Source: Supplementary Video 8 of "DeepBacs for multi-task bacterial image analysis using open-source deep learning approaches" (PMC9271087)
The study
The authors train open-source deep-learning networks on bacterial microscopy images for segmentation, object detection, denoising, artificial labelling and super-resolution prediction.

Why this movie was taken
It tests denoising on live E. coli expressing chromosomal MreB-sfGFPsw (grey), which marks MreB filaments at the inner membrane. Confocal images are of the bottom plane of the cells. Top row, left to right: high signal-to-noise (SNR) recording; raw low-SNR recording; the low-SNR recording denoised with CARE (supervised deep learning, trained on paired low/high-SNR images); the same denoised with PureDenoise (parametric, can use several frames). The high-SNR panel is a different field of view. Bottom row: magnified yellow boxes, with coloured TrackMate tracks (20-frame segments). The caption also names Noise2Void, but no panel carries that label. Clocks run from 0 to 85.26 s (high SNR) and 0 to 42.63 s (other panels), so the high-SNR panel advances twice as much time per frame. Scale bars 2 µm (top), 0.5 µm (bottom).

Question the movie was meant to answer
How do the MreB signal and its tracks behave over time in the raw and denoised recordings, compared with the high-SNR recording?

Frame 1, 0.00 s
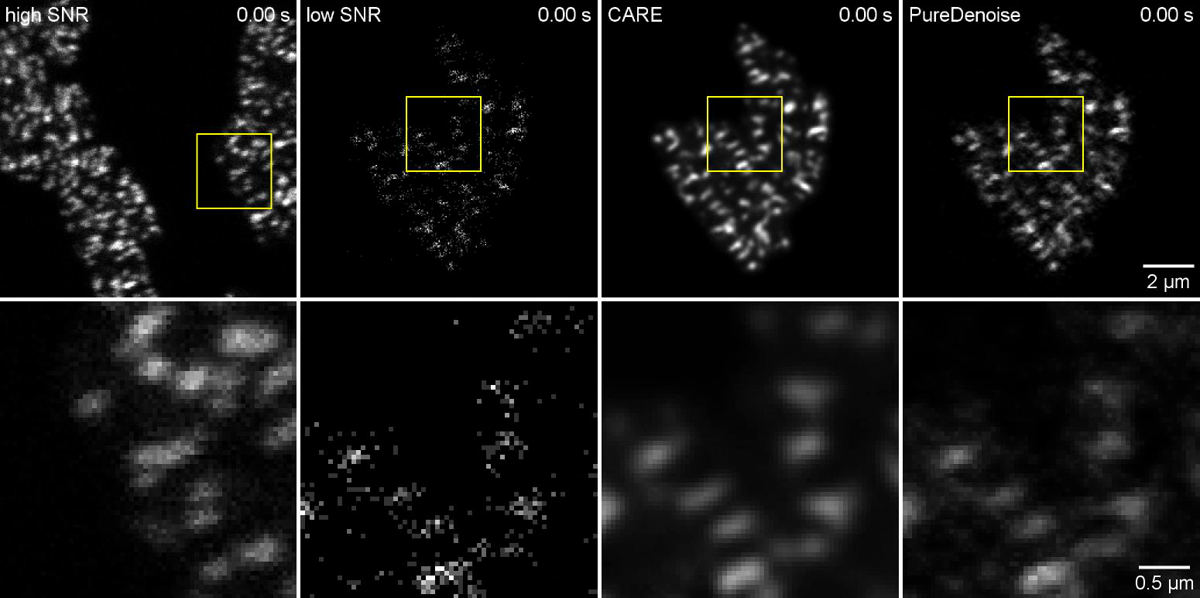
These E. coli build their rod-shaped wall with the help of MreB, a bacterial actin homologue that polymerises into short filaments on the inner face of the inner membrane. Other work shows that MreB, with RodZ, belongs to the Rod complex, in which RodA polymerises glycan strands and PBP2 crosslinks them. That synthesis drives the filaments around the cell's circumference, at about 14 nm/s in one E. coli study (PMC7719821), so a filament should take about a minute to cross a micrometre of the membrane facing the coverslip.

At time zero, MreB is already divided into many separate patches across the clustered cells, rather than forming a continuous helix or a diffuse pool. In the well-exposed cells, the patches are about 0.3–0.7 µm long and many share a slanted orientation, probably across the cell's long axis; diffraction hides whether each is one filament or several. In the dimly lit cells, MreB yields only scattered photon clusters. CARE renders these as compact, smooth rods and PureDenoise as fainter, grainier patches at mostly matching positions, so the weakest ones are less certain filaments.

No tracks are drawn yet, so motion is untested. The recordings will show whether gentle illumination still allows individual filaments to be followed.

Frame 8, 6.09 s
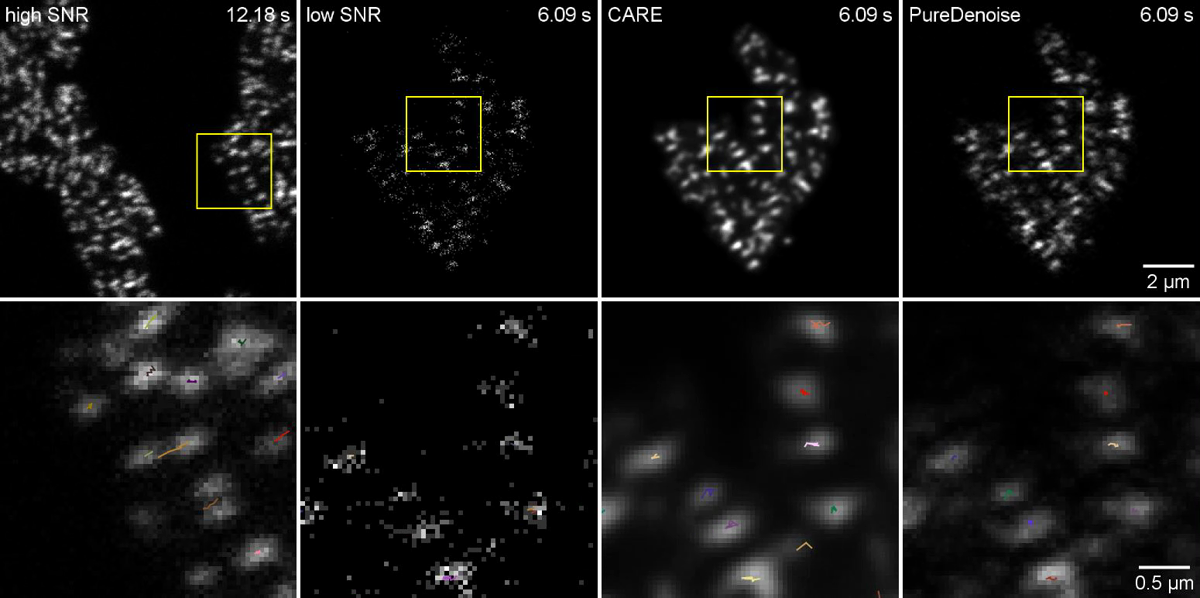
MreB sorts into moving and resting patches within these first seconds. In the well-exposed cells, several patches glide about 0.1–0.2 µm along their slanted axes in 12 s, roughly 10–20 nm/s, some in opposite directions. The compact patch and the edge-side patch stay within a few tens of nanometres, so drift of the cells is not the cause. This fits filaments pulled by wall synthesis beside filaments that are not engaged; in E. coli, bound PBP2 likewise splits into persistently moving and immobile molecules (PMC7089770).

One elongated patch resolves into two lobes. Its track lengthens by about 0.3 µm, mostly in the first 9 s, and a second track then starts on the other lobe. Much of that length is the detected centre moving from the middle of the merged patch onto one lobe; the lobe itself advances only about 0.15 µm. Two unresolved filaments are probably separating.

In the dim cells, only a few raw patches acquire tracks, whereas both denoised versions follow many of the same patches. The uppermost patch of the column shifts about 0.1 µm, little more than its position noise, so directed motion is not yet proven there. One weak CARE patch fades, leaving only its track; the MreB there may have disassembled or moved away, or too few photons supported it.

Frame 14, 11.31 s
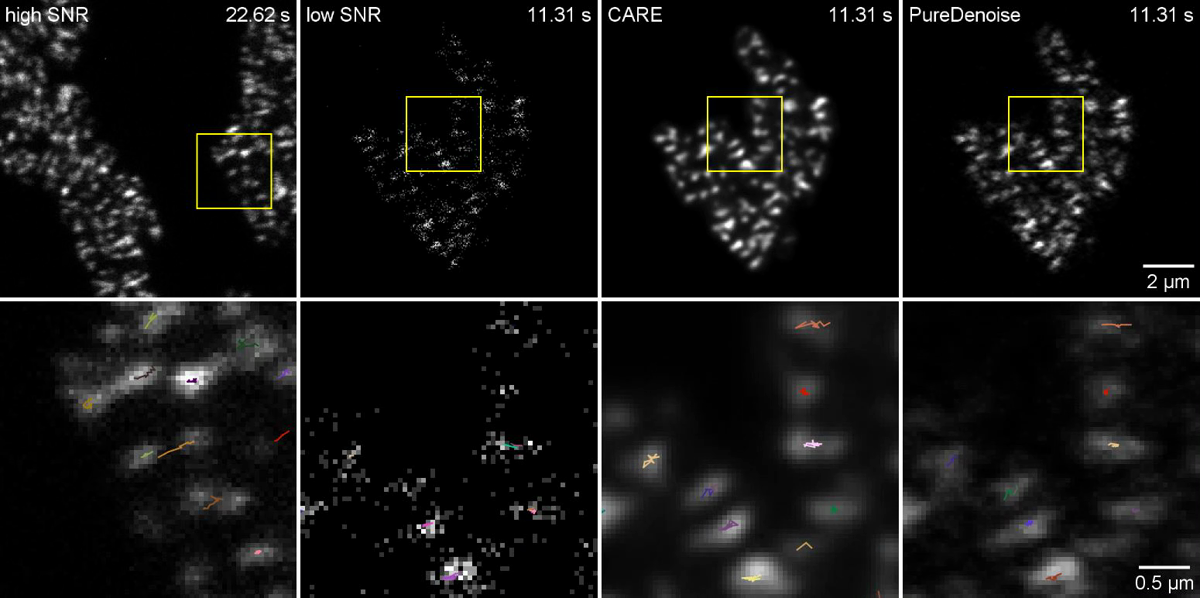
MreB filaments glide into one another's neighbourhoods, so patches that were separate become linked. In the well-exposed cells, a dim streak that began beside the compact patch slides toward the diffuse patch at about 15 nm/s and briefly joins the two before merging with the latter near 20 s. Between about 17 and 19 s, signal also begins to bridge a gap of roughly 0.6 µm near the cell edge, and it strengthens by 22.6 s. The patch at the inner end of the bridge moves about 0.1 µm into it, at roughly 12 nm/s, and its track lengthens the same way, while the edge-side patch reaches inward. Gliding therefore explains much of the bridge, though filament growth may add to it. At the opposite side of the magnified area, another patch keeps gliding at about 14 nm/s as it fades, so it may be disassembling or leaving the focal plane; bleaching alone is unlikely because neighbours stay bright.

One lobe of the split patch still creeps forward, but slows and dims. Its track stops near 16 s because detection ended, which does not show that the filament paused.

In the dim cells, the uppermost patch moves roughly 0.1 µm toward the open side of its column in raw and denoised versions alike. CARE adds a zigzag of about 40 nm to that path, where PureDenoise draws a straighter line.

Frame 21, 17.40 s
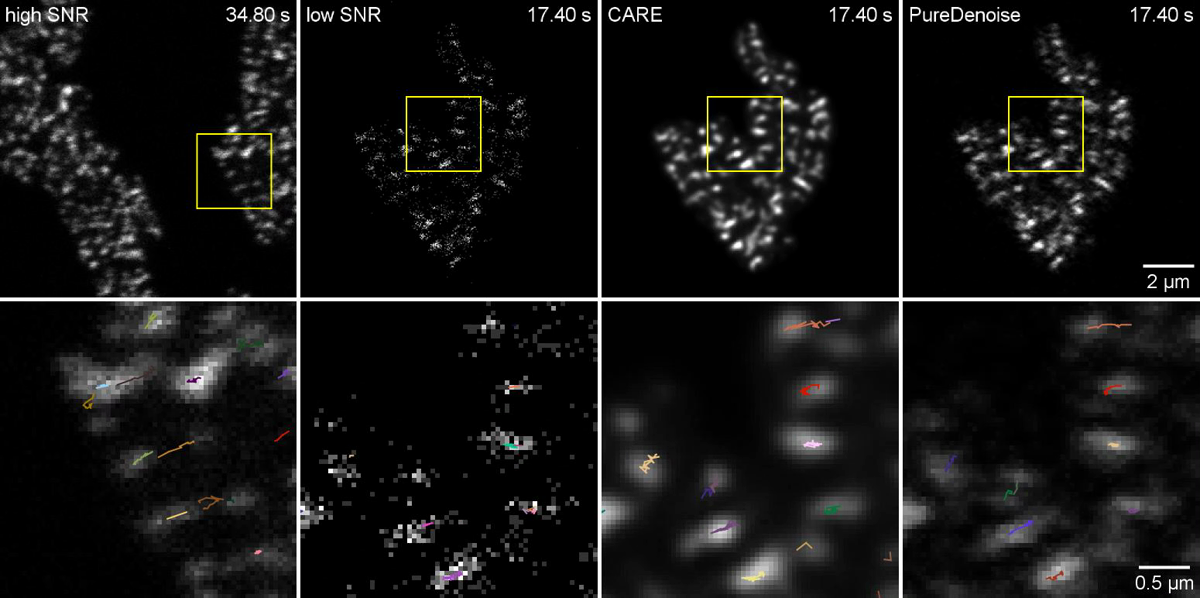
MreB completes a crossing near the cell edge: the patch that entered the bridge travels about 0.3 µm further between 22.6 and 34.8 s, roughly 25 nm/s. It merges with the edge-side patch, where the signal brightens and a new track starts, while a gap reopens beside the compact patch. Part of that apparent speed probably comes from the two patches merging, but sustained gliding is the simplest reading, because the signal leaves one end of the bridge as it gathers at the other.

Lower down, one MreB patch parts into two that move in opposite directions. One continues at about 11 nm/s; the other slides back at about 8 nm/s and brightens, which drift cannot produce. Its new track, about 0.2 µm long, appears too abruptly to measure that motion by itself. One lobe of the upper two-lobed patch meanwhile dims.

In the dim cells, one patch in the column brightens, lengthens and shifts roughly 0.13 µm along its long axis, mostly after 14 s. CARE, PureDenoise and the raw photons agree on the direction. The uppermost patch moves about 0.15–0.2 µm the opposite way before slowing. Opposed motion of neighbours argues for separately driven filaments; in B. subtilis, MreB complexes also move independently of nearby ones (PMC5854468).

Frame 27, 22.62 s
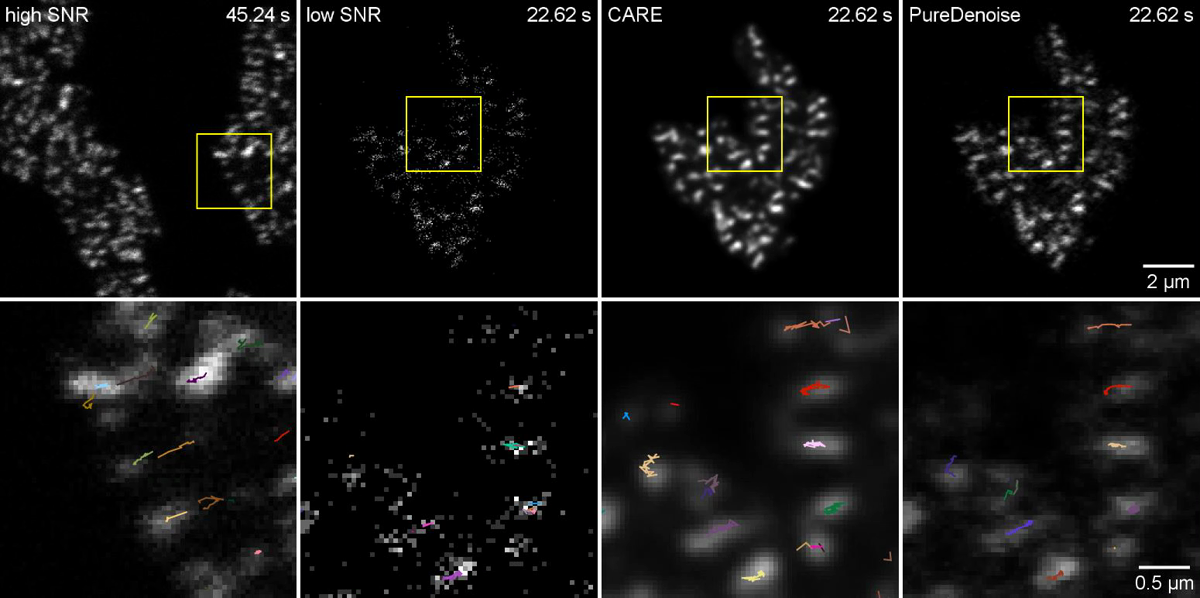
MreB keeps gliding locally while other sites hold still. In the well-exposed cells, the brightest patch advances toward its diffuse neighbour at about 9 nm/s from 36 to 43 s and stretches into a slanted band roughly half a micrometre or more long by 45 s. The whole patch moved less than 0.1 µm, so the rest of its extension needs lengthening, or a second filament converging below the diffraction limit. The patch that crossed to the edge now comes to rest there, and a gap still separates the edge from the band. A dim slanted patch below fades, while the compact patch beneath it brightens without moving; MreB is probably being lost at one site and gathered at the other, since bleaching could not brighten either.

In the dim cells, the patch that had started to glide continues the same way at about 13 nm/s, although it dims. A patch low in its column strengthens in all three versions and moves in the same direction at a similar speed, supporting a real filament. In the left-hand cell, one patch turns back along its short path and then advances steadily, about 0.1 µm in 5 s. A weak CARE patch instead fades within about 4 s, over sparse photons; its brief track could reflect turnover or noise.

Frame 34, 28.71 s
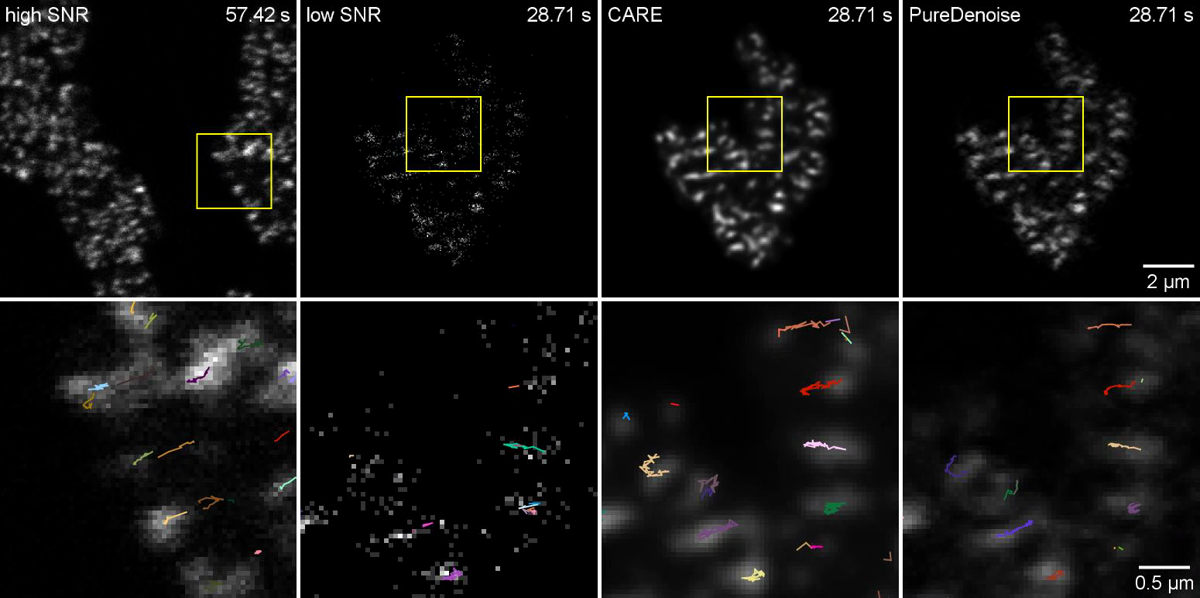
MreB shows both behaviours side by side again. In the well-exposed cells, a patch at the side of the magnified area opposite the cell edge starts to glide along its slanted axis, about 0.1 µm between 47 and 57 s, followed by a new track. The compact patch lower down brightens over the same time while staying within about 20 nm, so it accumulates MreB without travelling. The edge-side patch dims, while diffuse signal links it to MreB higher in the same cluster, and the brightest band loses its sharp elongated form with little net movement. Remodelling or overlap of unresolved filaments explains those two best; bleaching may add to the dimming.

In the dim cells, one mid-column patch shifts roughly 0.1 µm along its long axis in all three versions, at about 20 nm/s. The patch above it and the weaker one low in the column move the same way, but another between them does not, and in the left-hand cell one patch moves the opposite way by about 0.15 µm. Drift is therefore excluded, and several filaments are gliding at once. Agreement among versions is limited support, since all use the same photons. The whole dim field loses roughly a quarter of its signal during these 6 s, so the fading of the weaker patch in CARE need not mean disassembly.

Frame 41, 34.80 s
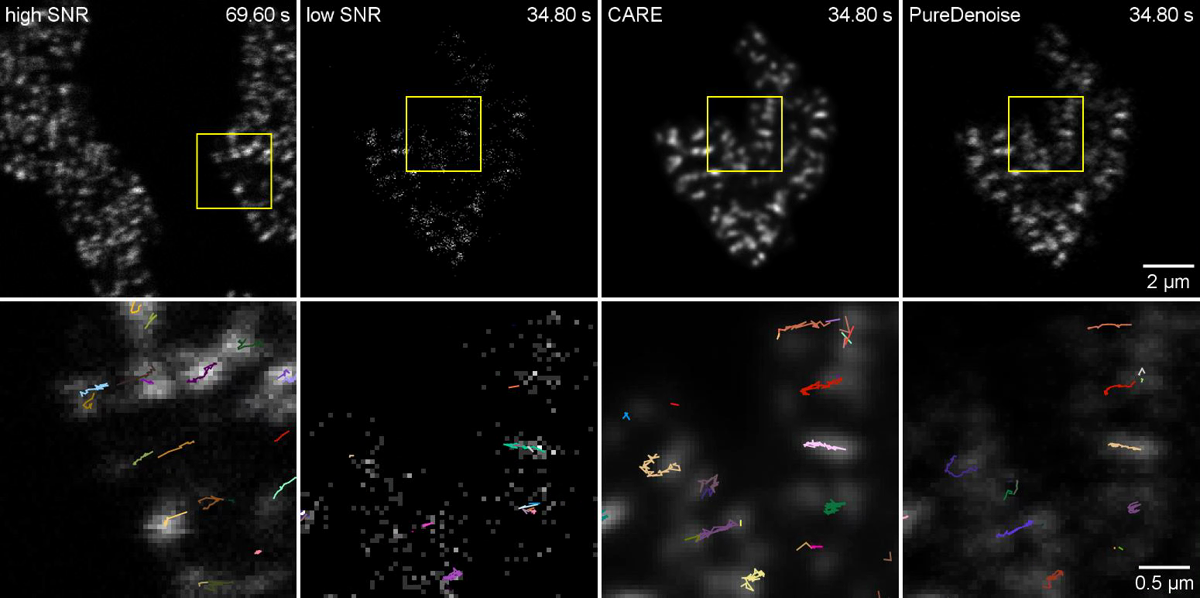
MreB in the bright band divides: from about 60 s one part slides away along the slanted axis while the other stays. The moving part covers about 0.15 µm between 63 and 70 s, roughly 20 nm/s, dimming as it goes, so the stationary end becomes the brighter one by 70 s. Two filaments separating explains this better than signal flowing back and forth. On the band's other side, diffuse signal gathers into a compact patch roughly half a micrometre from it, with a new track. This patch shifts about 0.1 µm toward the cell edge as it brightens, so a filament probably slid out from the band's end, although local growth or dim filaments converging could also contribute. The patch that began gliding opposite the cell edge continues at about 15 nm/s, and the compact patch lower down stays in place, which argues against drift.

In the dim cells, the whole field reaches its dimmest at about 31–35 s. Against that, one mid-column patch brightens from about 33 s in all three versions while its track barely lengthens, so MreB probably accumulated there, though photon statistics may contribute. The lowest tracked patch dims more than the field does as its raw photons thin. A new CARE track beside a fading elongated patch lacks a PureDenoise counterpart, so it remains doubtful.

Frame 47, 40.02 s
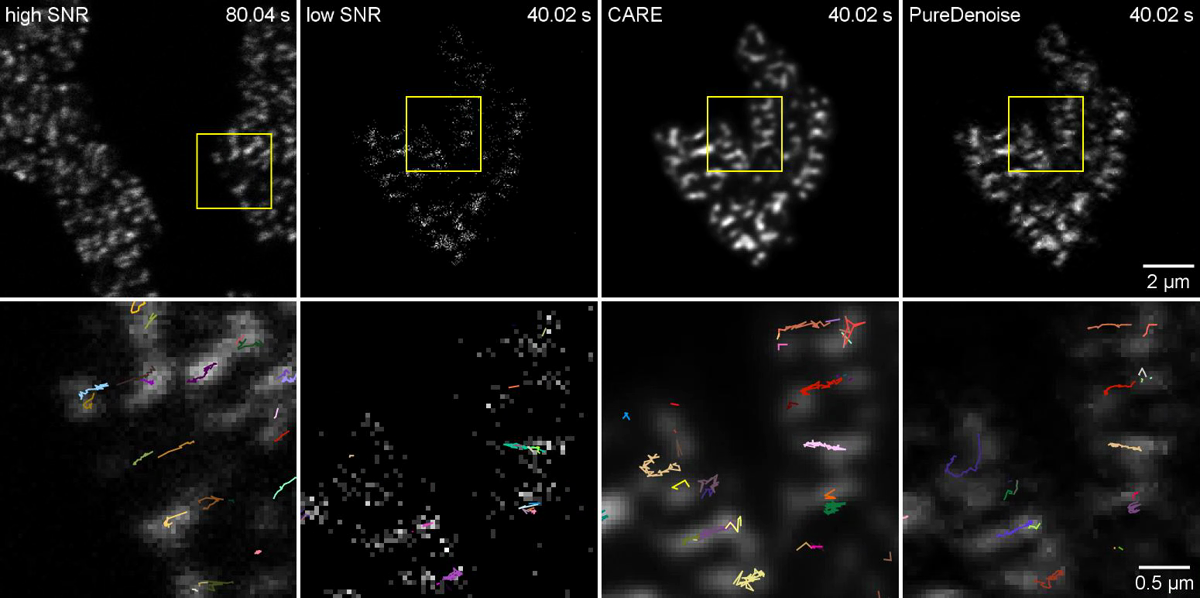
MreB keeps moving through the well-exposed cells as separate filaments. The part that left the brightest band glides on by about 0.12 µm in 10 s, roughly 12 nm/s, while the part left behind stays. MreB also builds up at the side of the magnified area opposite the cell edge, where there was almost none earlier, so filaments are still entering this patch of membrane or assembling there. The compact patch low in the area dims and spreads between about 70 and 80 s along the common slanted direction, while its track barely advances; its MreB is probably dispersing or beginning to slide out, with bleaching a possible contributor. The newer patch beside the band becomes a slanted streak, roughly parallel to nearby bands.

In the dim cells, the whole field recovers by about 40%, so an elongated band that brightens low in the left-hand cell has gained little MreB of its own. Near the top of the column, signal rises faster than the field in all three versions, so local accumulation is credible there. Above the elongated band, CARE shows signal stretching, peaking near 39 s and fading by 40 s. PureDenoise's track there moves roughly 0.3 µm over about 4 s, near 80 nm/s and several times faster than typical gliding, while CARE starts separate tracks. That track probably links different filaments or noise peaks, so it should not be read as MreB velocity.

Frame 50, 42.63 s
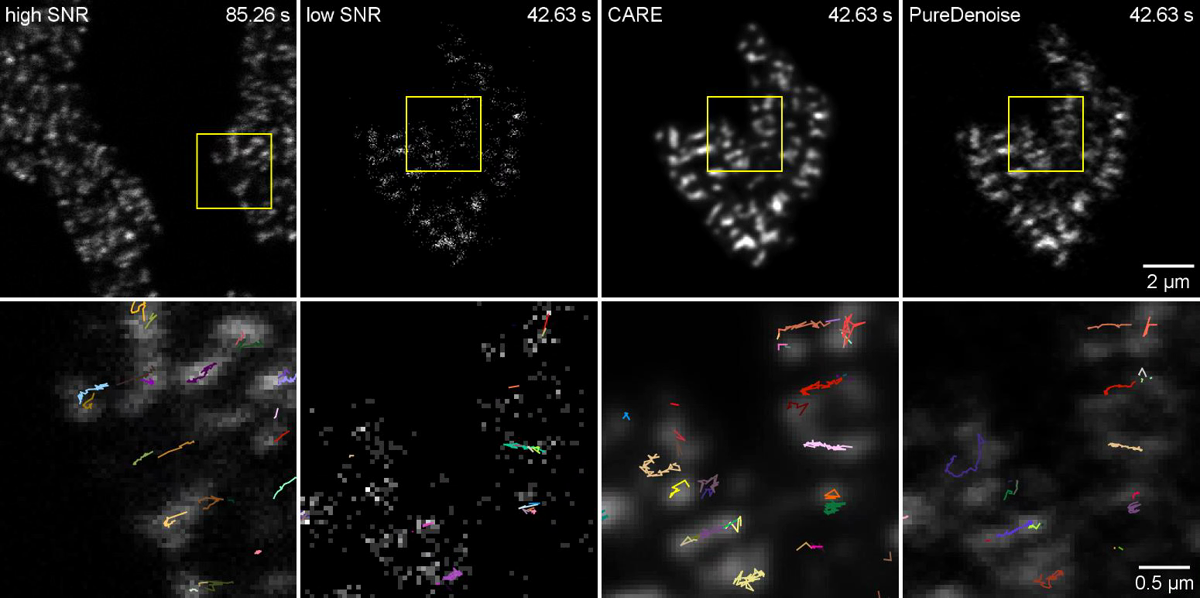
MreB in the well-exposed cells changes little over these last 5 s, as expected when 10–20 nm/s gliding would move a filament only 0.05–0.1 µm. The stationary part of the brightest band keeps its position; the part that left it advances by about 0.05–0.1 µm. The formerly compact patch low in the area is now a broad slanted patch, with its brightest point about 0.2 µm from the old centre although its track stays put. Its MreB has probably spread along the common direction.

In the dim cells, the stretched MreB signal that CARE lost by 40 s returns within a second and persists to the end. Its earlier fading is therefore better read as photon undersampling than disassembly. Below it, a patch becomes more compact and its CARE track advances only about 0.1 µm. In the neighbouring cell, CARE briefly joins two patches, separates them, then partly rejoins them over sparse raw photons, so this is no evidence of fusion.

Overall, some MreB sites last tens of seconds while other filaments glide steadily between them, at speeds expected for wall synthesis. Denoising recovers more trackable patches than the raw recording. The longest CARE and PureDenoise tracks do show sustained gliding, and the time-averaged raw photons confirm it, but brief appearances and isolated jumps still do not measure turnover or velocity.

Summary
MreB polymerises on the inner membrane. In other work, it moves around the circumference as the Rod complex inserts wall material, at about 14 nm/s in one E. coli study (PMC7719821). In this movie, MreB forms discrete, often slanted patches, each possibly containing several filaments. Some glide steadily along their slanted axes; others rest for tens of seconds.

In the well-exposed cells, one patch resolves into two lobes by about 12 s. Another glides about 0.7 µm to the cell edge over roughly 45 s, forming a bridge at 17–23 s that parts by about 35 s. A lower patch splits into parts moving in opposite directions at 8–11 nm/s. The brightest patch stretches into a slanted band by 45 s; one part leaves it from about 60 s, and a new patch gathers on its other side at 63–70 s. Overall signal falls by about a third, probably through bleaching.

In the dim cells, at least three column patches move 0.3–0.5 µm over 30–43 s, the uppermost opposite to those below. Field-wide signal dips by about 40% near 31–35 s and recovers, so focus or illumination, not only bleaching, changes brightness there.

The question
MreB glides in both recordings. Most long-lived high-SNR patches advance in fairly straight lines, typically at 7–12 nm/s; shuffling the frame order abolishes this. Their drawn tracks often look short because detection ends when patches meet or fade, and finished tracks stay on screen. In the dim cells, straight-moving patches run at about 10–16 nm/s in CARE, PureDenoise and the raw photons once these are averaged over several frames. The frame-by-frame raw recording supports only a few tracks, whereas both denoised versions follow more patches, some for 0.3–0.5 µm. CARE keeps patches compact but adds position jitter of about 40 nm, doubtful tracks and transient fading or joining. PureDenoise is grainier, and one track moves about 0.3 µm in 4 s near 36–39 s, probably by linking different patches. The agreement in speed is encouraging, but the cells differ and the dim ones have no ground truth, so accuracy remains untested. No Noise2Void panel is labelled.

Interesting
1. Gliding and resting MreB coexist: the low compact patch in the well-exposed cells stays within about 20 nm from 40 to 75 s while others travel. Resting filaments may lack an active synthase; bound PBP2 in E. coli also splits into moving and immobile molecules (PMC7089770). Confidence is high for the two behaviours, low for the cause. Two-colour tracking of MreB and PBP2 would test it.

2. Several dim-cell patches form a column, mostly about 0.6 µm apart, and move across it in opposite directions. This suggests filaments aligned around the circumference but driven separately, as in B. subtilis (PMC5854468). Confidence is moderate for alignment, low for regular spacing. A membrane label would give each cell's axis; inhibiting PBP2 with mecillinam should stop synthesis-driven motion while leaving localisation jitter.

3. Below the boxed area in the dim cells, MreB signal falls relative to the rest of the field, by about 40% by 31 s, and stays low to the end. This could mean local disassembly or filaments leaving, but a local focus change or bleaching could explain it. Confidence is low. Z-stacks with a membrane marker and a fixed-cell bleaching control would distinguish these.

